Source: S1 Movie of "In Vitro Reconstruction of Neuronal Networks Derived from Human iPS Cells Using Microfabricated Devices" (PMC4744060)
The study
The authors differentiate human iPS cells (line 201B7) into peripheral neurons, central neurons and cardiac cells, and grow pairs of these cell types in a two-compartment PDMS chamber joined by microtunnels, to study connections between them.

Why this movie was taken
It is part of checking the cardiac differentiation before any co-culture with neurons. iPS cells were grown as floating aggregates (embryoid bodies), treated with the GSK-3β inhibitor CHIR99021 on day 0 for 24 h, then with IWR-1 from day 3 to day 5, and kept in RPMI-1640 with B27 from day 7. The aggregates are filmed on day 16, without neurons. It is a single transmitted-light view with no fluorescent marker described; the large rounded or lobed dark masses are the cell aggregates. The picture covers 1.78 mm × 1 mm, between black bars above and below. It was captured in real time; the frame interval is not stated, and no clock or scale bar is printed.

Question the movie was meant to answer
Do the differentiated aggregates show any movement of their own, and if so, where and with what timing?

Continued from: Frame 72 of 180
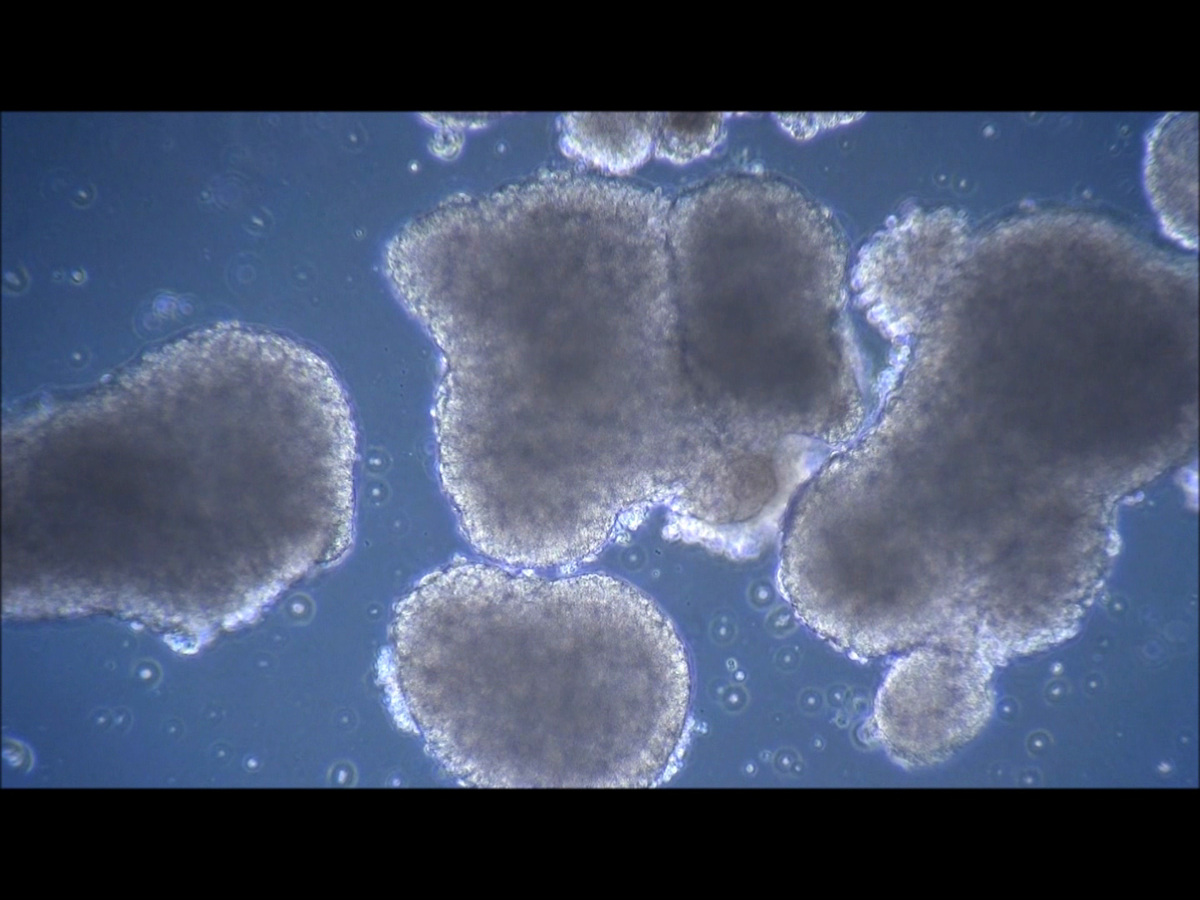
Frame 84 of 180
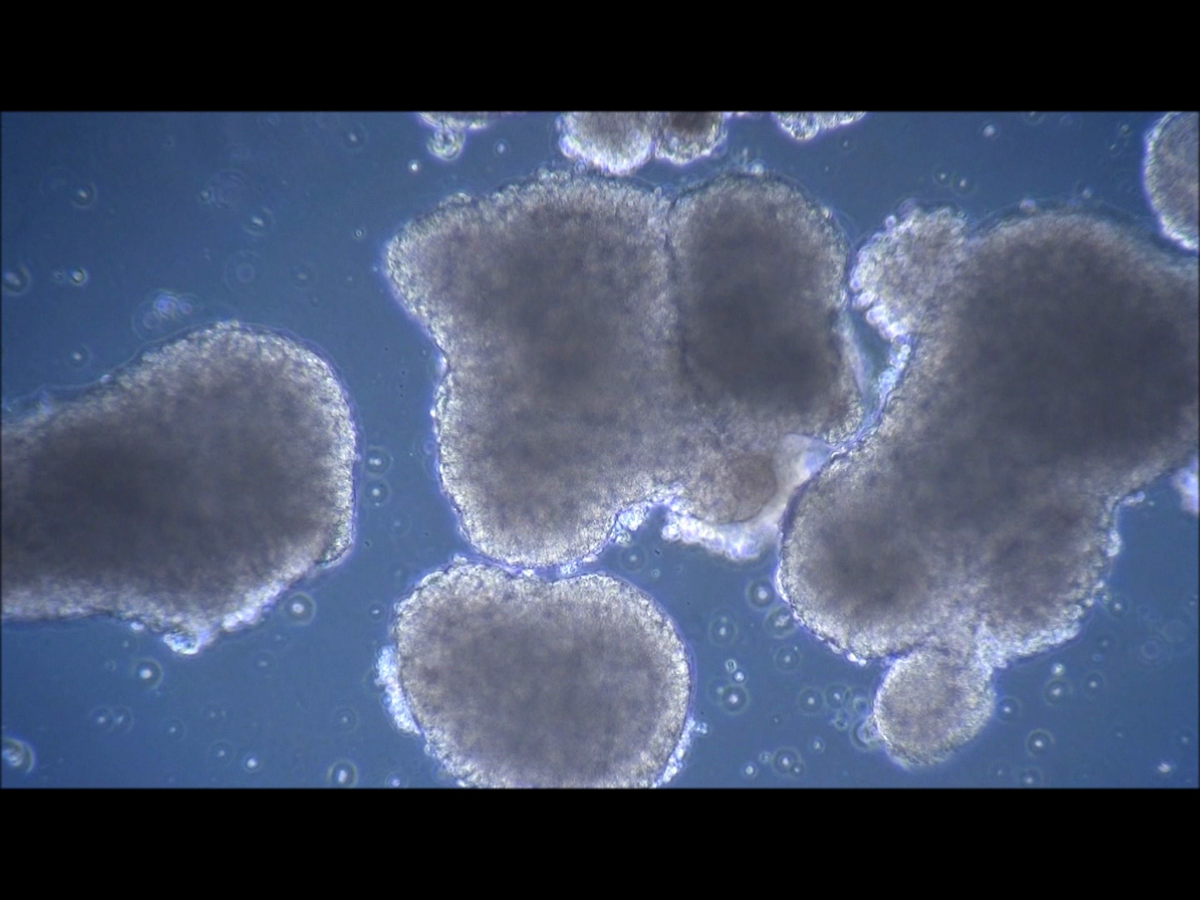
The large mass with the satellite bud completes its second beat. Its upper phase peaks near frame 75, with the side lobe about 5 µm toward the upper end and the outer rim and bud drawn 3 to 4 µm the same way. Everything then recoils: by frame 84 the side lobe lies within half a micrometre of rest and the lower arm within 1 µm. Size, direction and order match the first beat closely, so the same muscle regions are probably recruited in the same sequence, with relaxation again much slower than onset.

The clipped aggregate stays at rest, fifty frames after its first stroke began, while the large mass has already fired twice. Their pacemakers therefore run at different rates.

In the last two frames the rounded aggregate's outer margin steps 1 to 2 µm inward, at the same place as its earlier twitch and 58 frames after it. The large mass is relaxing by then, so the earlier near-simultaneous onsets were probably coincidence. The central mass remains quiet.

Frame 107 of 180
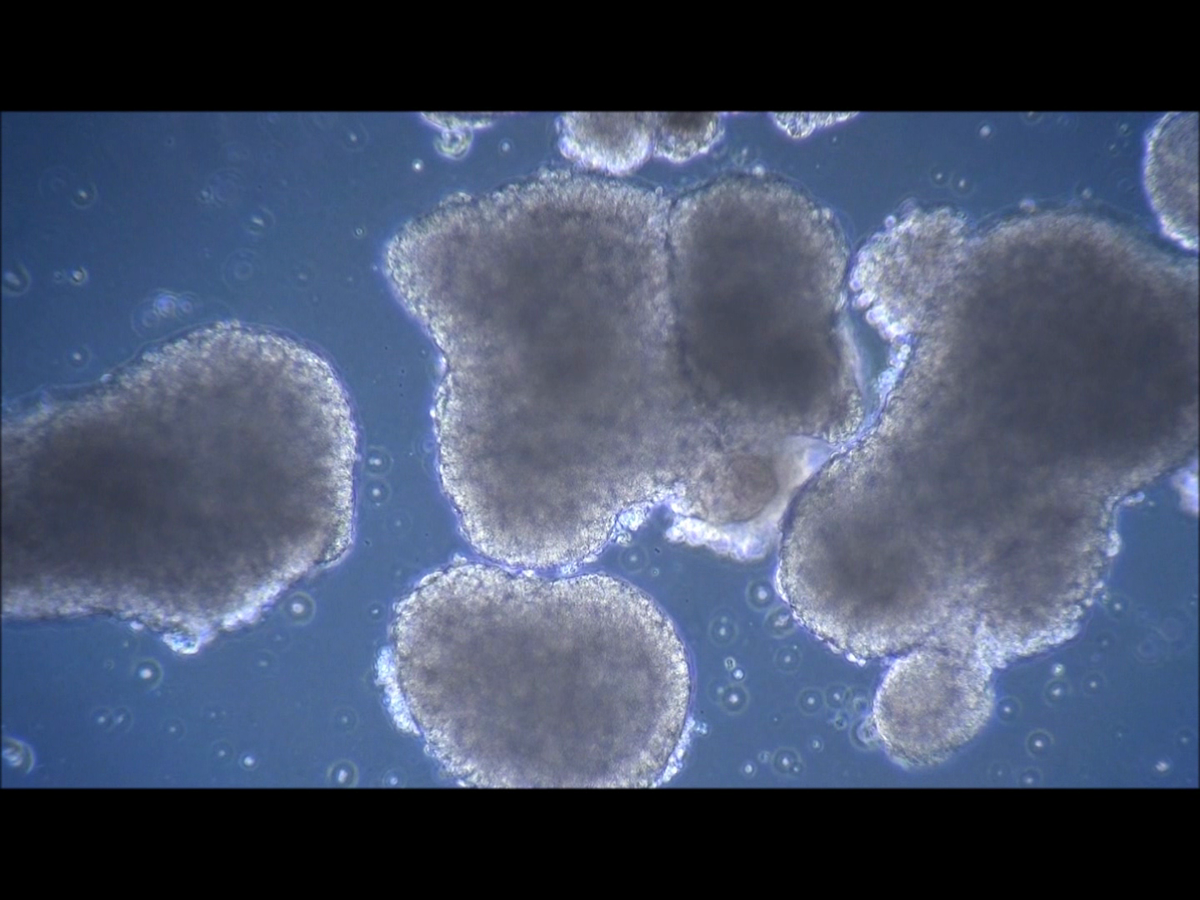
The clipped aggregate beats a second time, starting at frame 87, 53 frames after its first onset. The free end again sweeps about 7 µm along its margin toward the debris-bearing edge by frame 89, then pushes nearly 4 µm outward by frame 95, and is close to rest by frame 99. The nearest particles move less than 1 µm. Repeating the same two-stage path makes spontaneous contraction by far the best explanation, and rocking unlikely.

The rounded aggregate's weak twitch, begun at frame 84, peaks within two frames and fades, with a later ripple of under 2 µm on its opposite margin. The large mass with the bud rests, so three neighbours fire at unrelated times.

At frame 105 the upper-border group contracts again: its edges move 4 to 6 µm by frame 107 and draw the small rounded body about 9 µm toward them. In the same frames the shed cells under the central mass's basal lobe slide about 10 µm toward the large mass, while the rest of the central mass has hardly moved. A local contraction is probably starting beside that lobe.

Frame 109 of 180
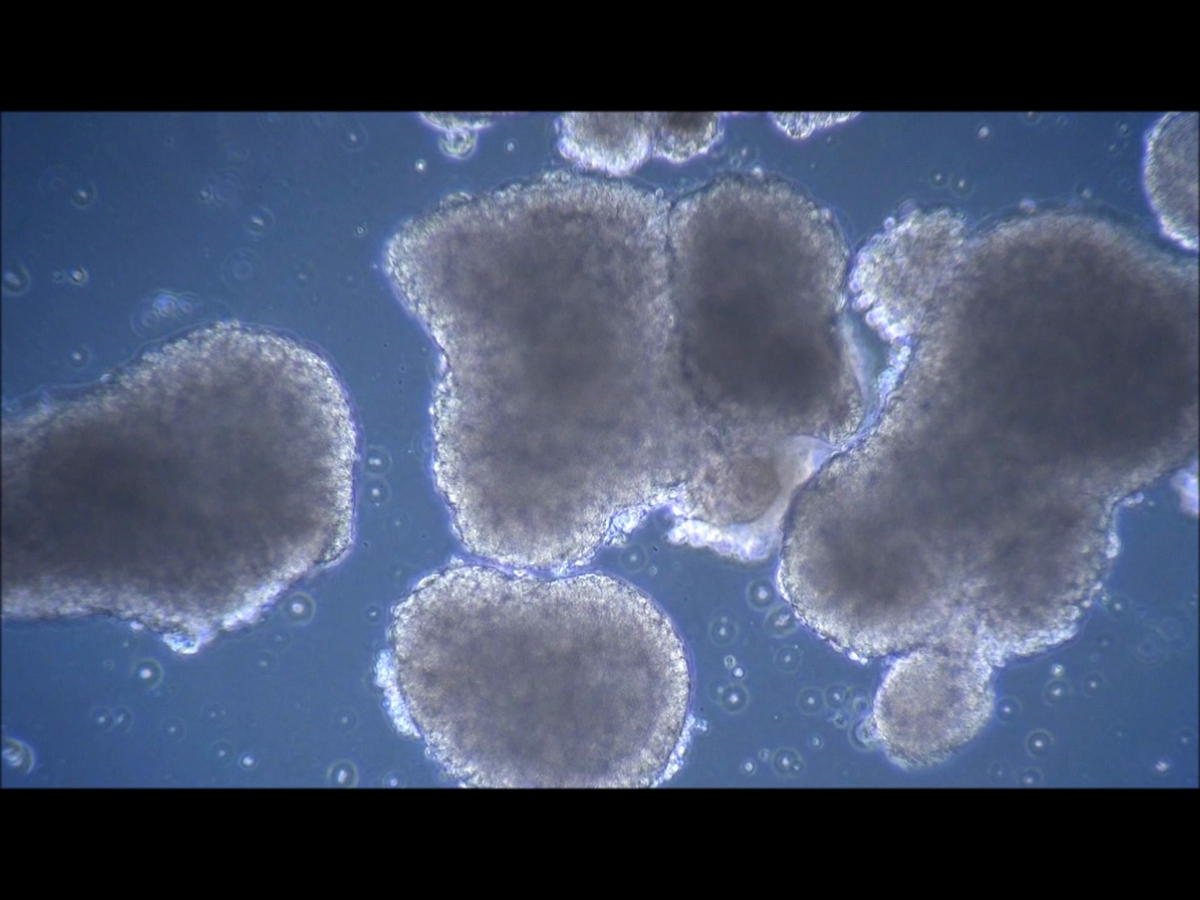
The central mass contracts in full at frame 108, two to three frames after its shed cells first moved. In two frames its lower main lobe is thrust about 10 µm toward the clipped aggregate's side, the tissue along the lower seam drops about 6 µm toward the cleft, and the basal lobe and shed cells stay displaced the opposite way, toward the large mass. The two lower ends therefore splay apart. The waist itself moves only about 2 µm, and the upper corner shifts 3 µm, so the whole mass is engaged, with the largest excursion below. The early move beside the basal lobe suggests that excitation began there and then recruited the larger body.

The rounded aggregate turns like a wheel against this moving margin, one side going down by 5 µm and the other up by 4 µm. It is being rolled by its neighbour, not beating.

The large mass with the bud starts its third beat in the same frames, 41 frames after its second. Because its earlier two beats came without the central mass, this overlap is probably chance. The clipped aggregate rests.

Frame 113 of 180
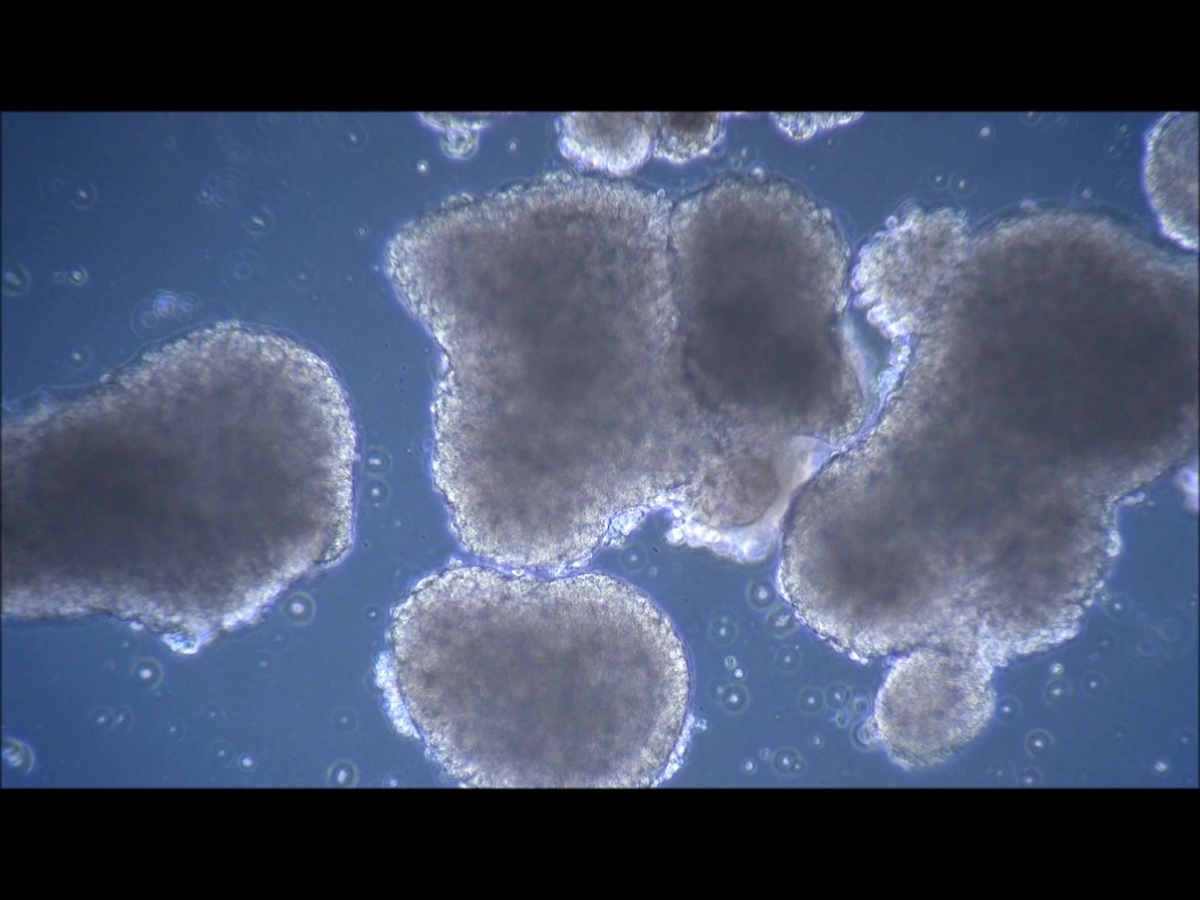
The central mass is still contracting. Its lower main lobe creeps from about 10 to 13 or 14 µm beyond rest, tissue along the lower seam sinks to about 8 µm, and the basal lobe is carried farther from the main body. The upper outer corner and top edge are now drawn 3 to 4 µm toward the seam. The fast thrust has given way to a slow approach to a plateau, as in muscle that keeps tension while calcium stays high and passive tissue slowly yields. The shed cells have begun to ease back slightly while the lobe above them goes on moving, so the part that started first may also be the first to let go.

The large mass with the bud follows its usual sequence: the lower arm is narrowest at frame 111, its inner rim about 5 µm inward, and by frame 113 the side lobe has swung nearly 3 µm toward the upper end. The contact with the displaced central mass has not altered that pattern by more than a micrometre or so. The upper-border group passes its peak. The clipped aggregate stays at rest.

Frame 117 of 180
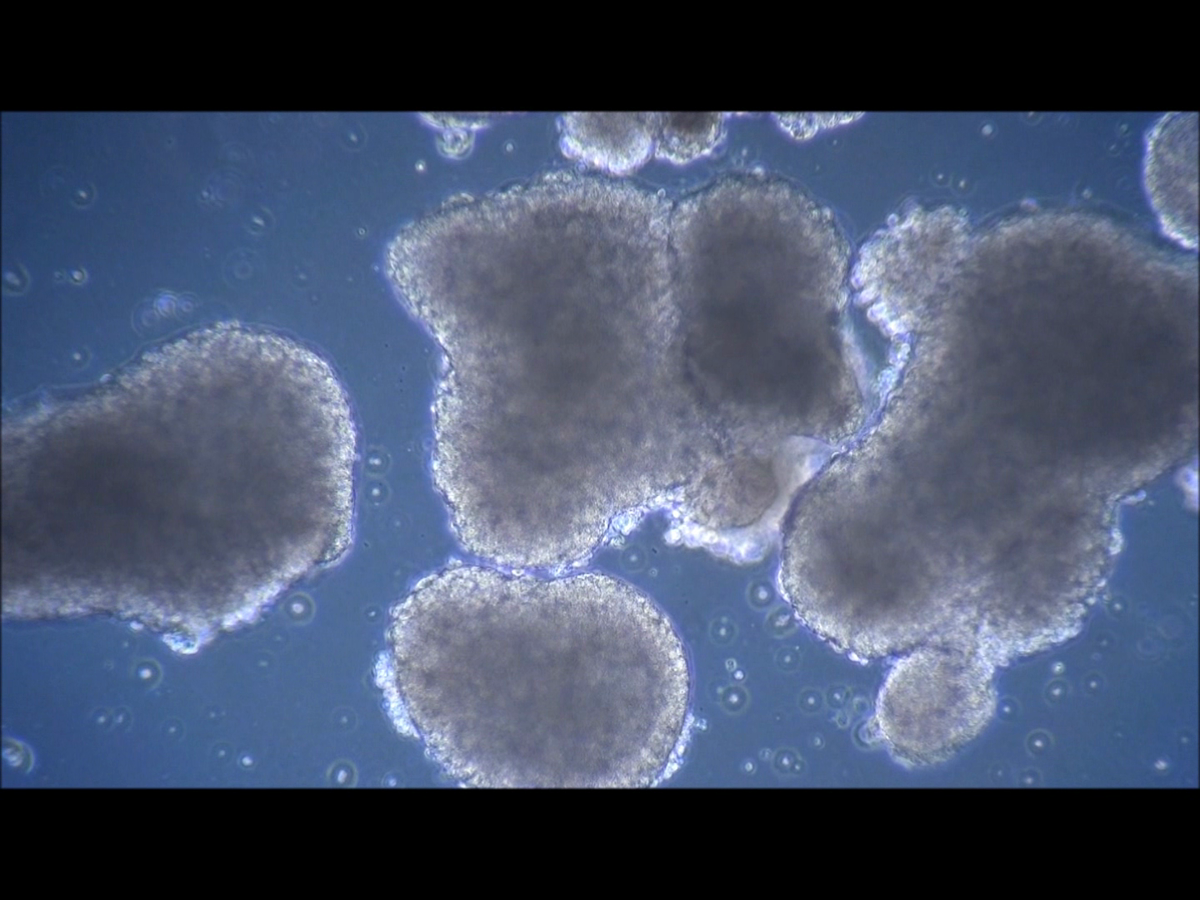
The central mass holds its contraction at full strength. Its lower main lobe peaks about 14 µm from rest near frame 115 and is still almost as far out at frame 117; the lower seam stays about 9 µm down and the basal lobe about 7 µm from its resting place. A plateau lasting several frames fits heart-muscle action potentials, whose sustained calcium entry prolongs shortening. Only the shed cells retreat steadily. The rounded aggregate stays rolled against the margin, confirming that it follows its neighbour.

The large mass with the bud reaches the peak of its second phase at frame 117, with the side lobe about 5 µm toward the upper end and the outer rim and bud drawn about 4 µm, slightly more than in earlier beats. The displaced central mass may add that small extra through their contact.

The upper-border group has nearly relaxed, and its small rounded body glides back several micrometres. Three aggregates are therefore in different phases at once: one holding, one peaking and one recovering. The clipped aggregate rests.

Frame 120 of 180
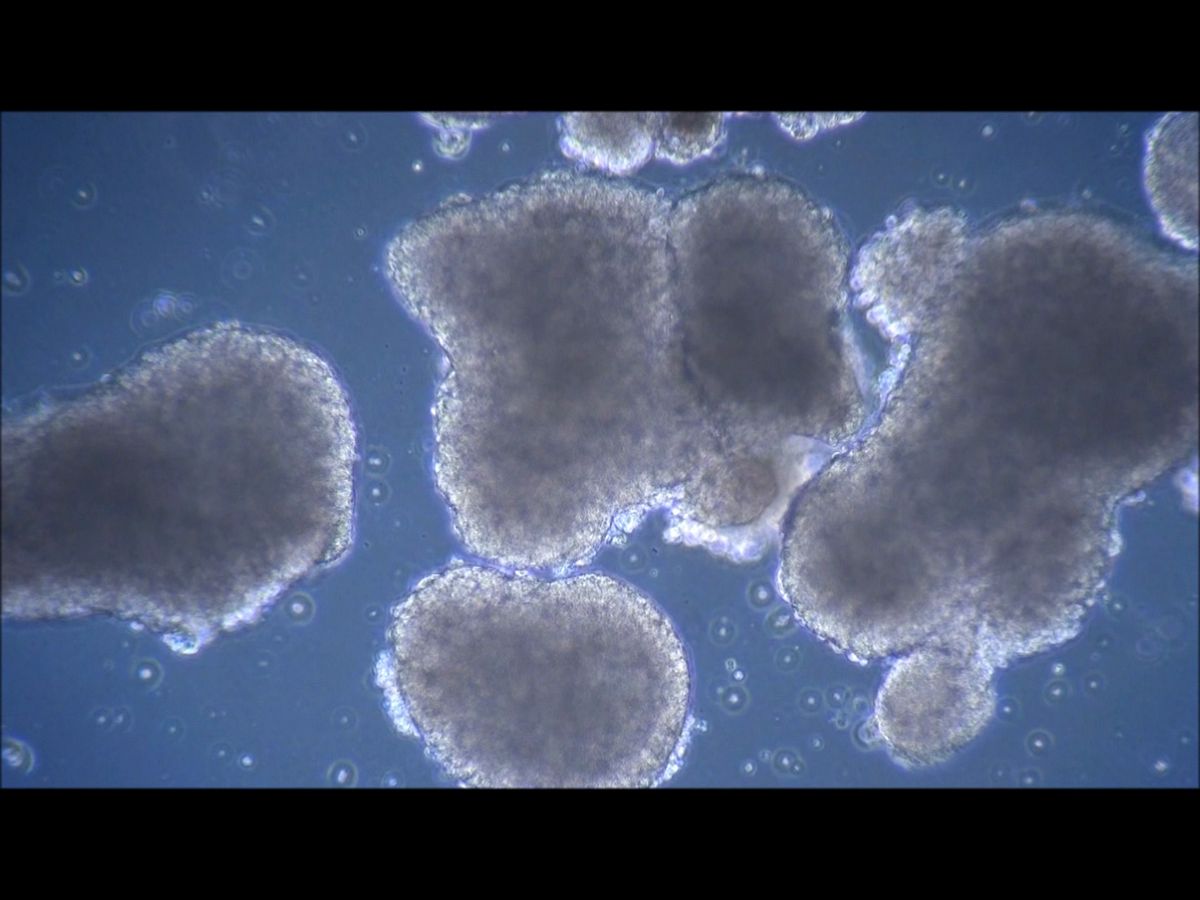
The central mass lets go. In three frames its lower main lobe returns from about 14 to 9 µm beyond rest, the lower seam rises from about 9 to 5.5 µm below it, and the basal lobe moves 2 to 3 µm back toward the main body. Recovery becomes fastest after roughly ten frames of sustained shortening, which fits repolarisation: calcium entry stops, stores refill, cross-bridges detach, and the stretched tissue recoils. The basal lobe's upward ride is therefore part of this recoil, not a new pull. The rounded aggregate rolls back along with the margin.

The large mass with the bud also relaxes quickly. Its side lobe falls from about 5 to under 2 µm from rest, and the outer rim and bud give back about half of their pull. The two touching masses recover together this time because their contractions happened to start together; that does not make them electrically one tissue. The small body near the upper-border group keeps drifting home, and the clipped aggregate rests.

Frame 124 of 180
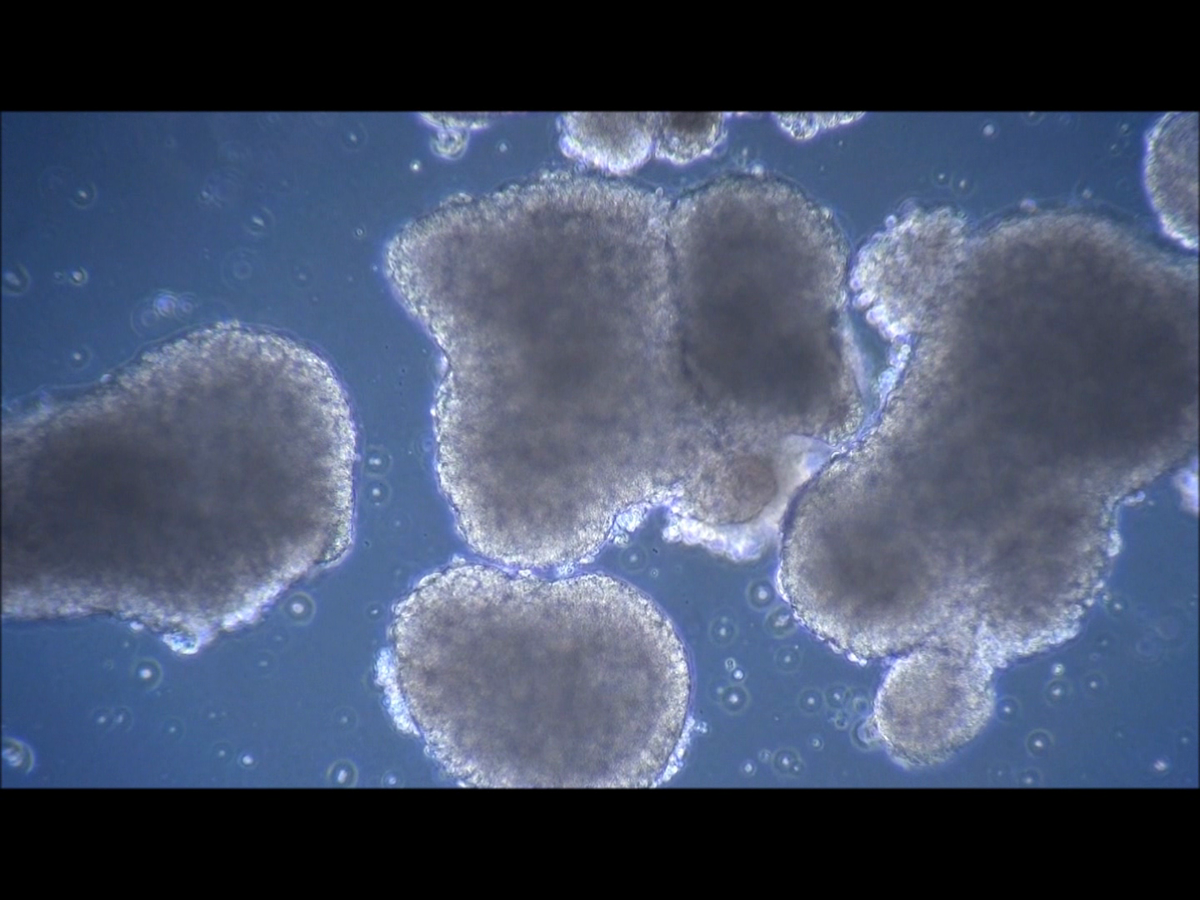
The central mass continues to relax, now more slowly. Its lower main lobe comes in from about 9 to 4 µm beyond rest, the lower seam to about 2 µm, and the basal lobe to within 2 µm; the rounded aggregate rolls back to about 2 µm. The lobe's core looks crisper because the tissue is returning to its earlier depth and position. The slowing tail fits viscoelastic recoil of a thick mass after active tension has ended.

In the large mass with the bud, only a residual displacement of 1 to 2 µm remains in the lower arm and bud, so its third beat is nearly over. It has started beats at frames 26, 67 and 108, a spacing of 41 frames each time, which points to a steady pacemaker.

The clipped aggregate is at rest 37 frames after its second onset. Its two onsets were 53 frames apart, so silence here is expected; a regular rhythm would bring the next near frame 140.

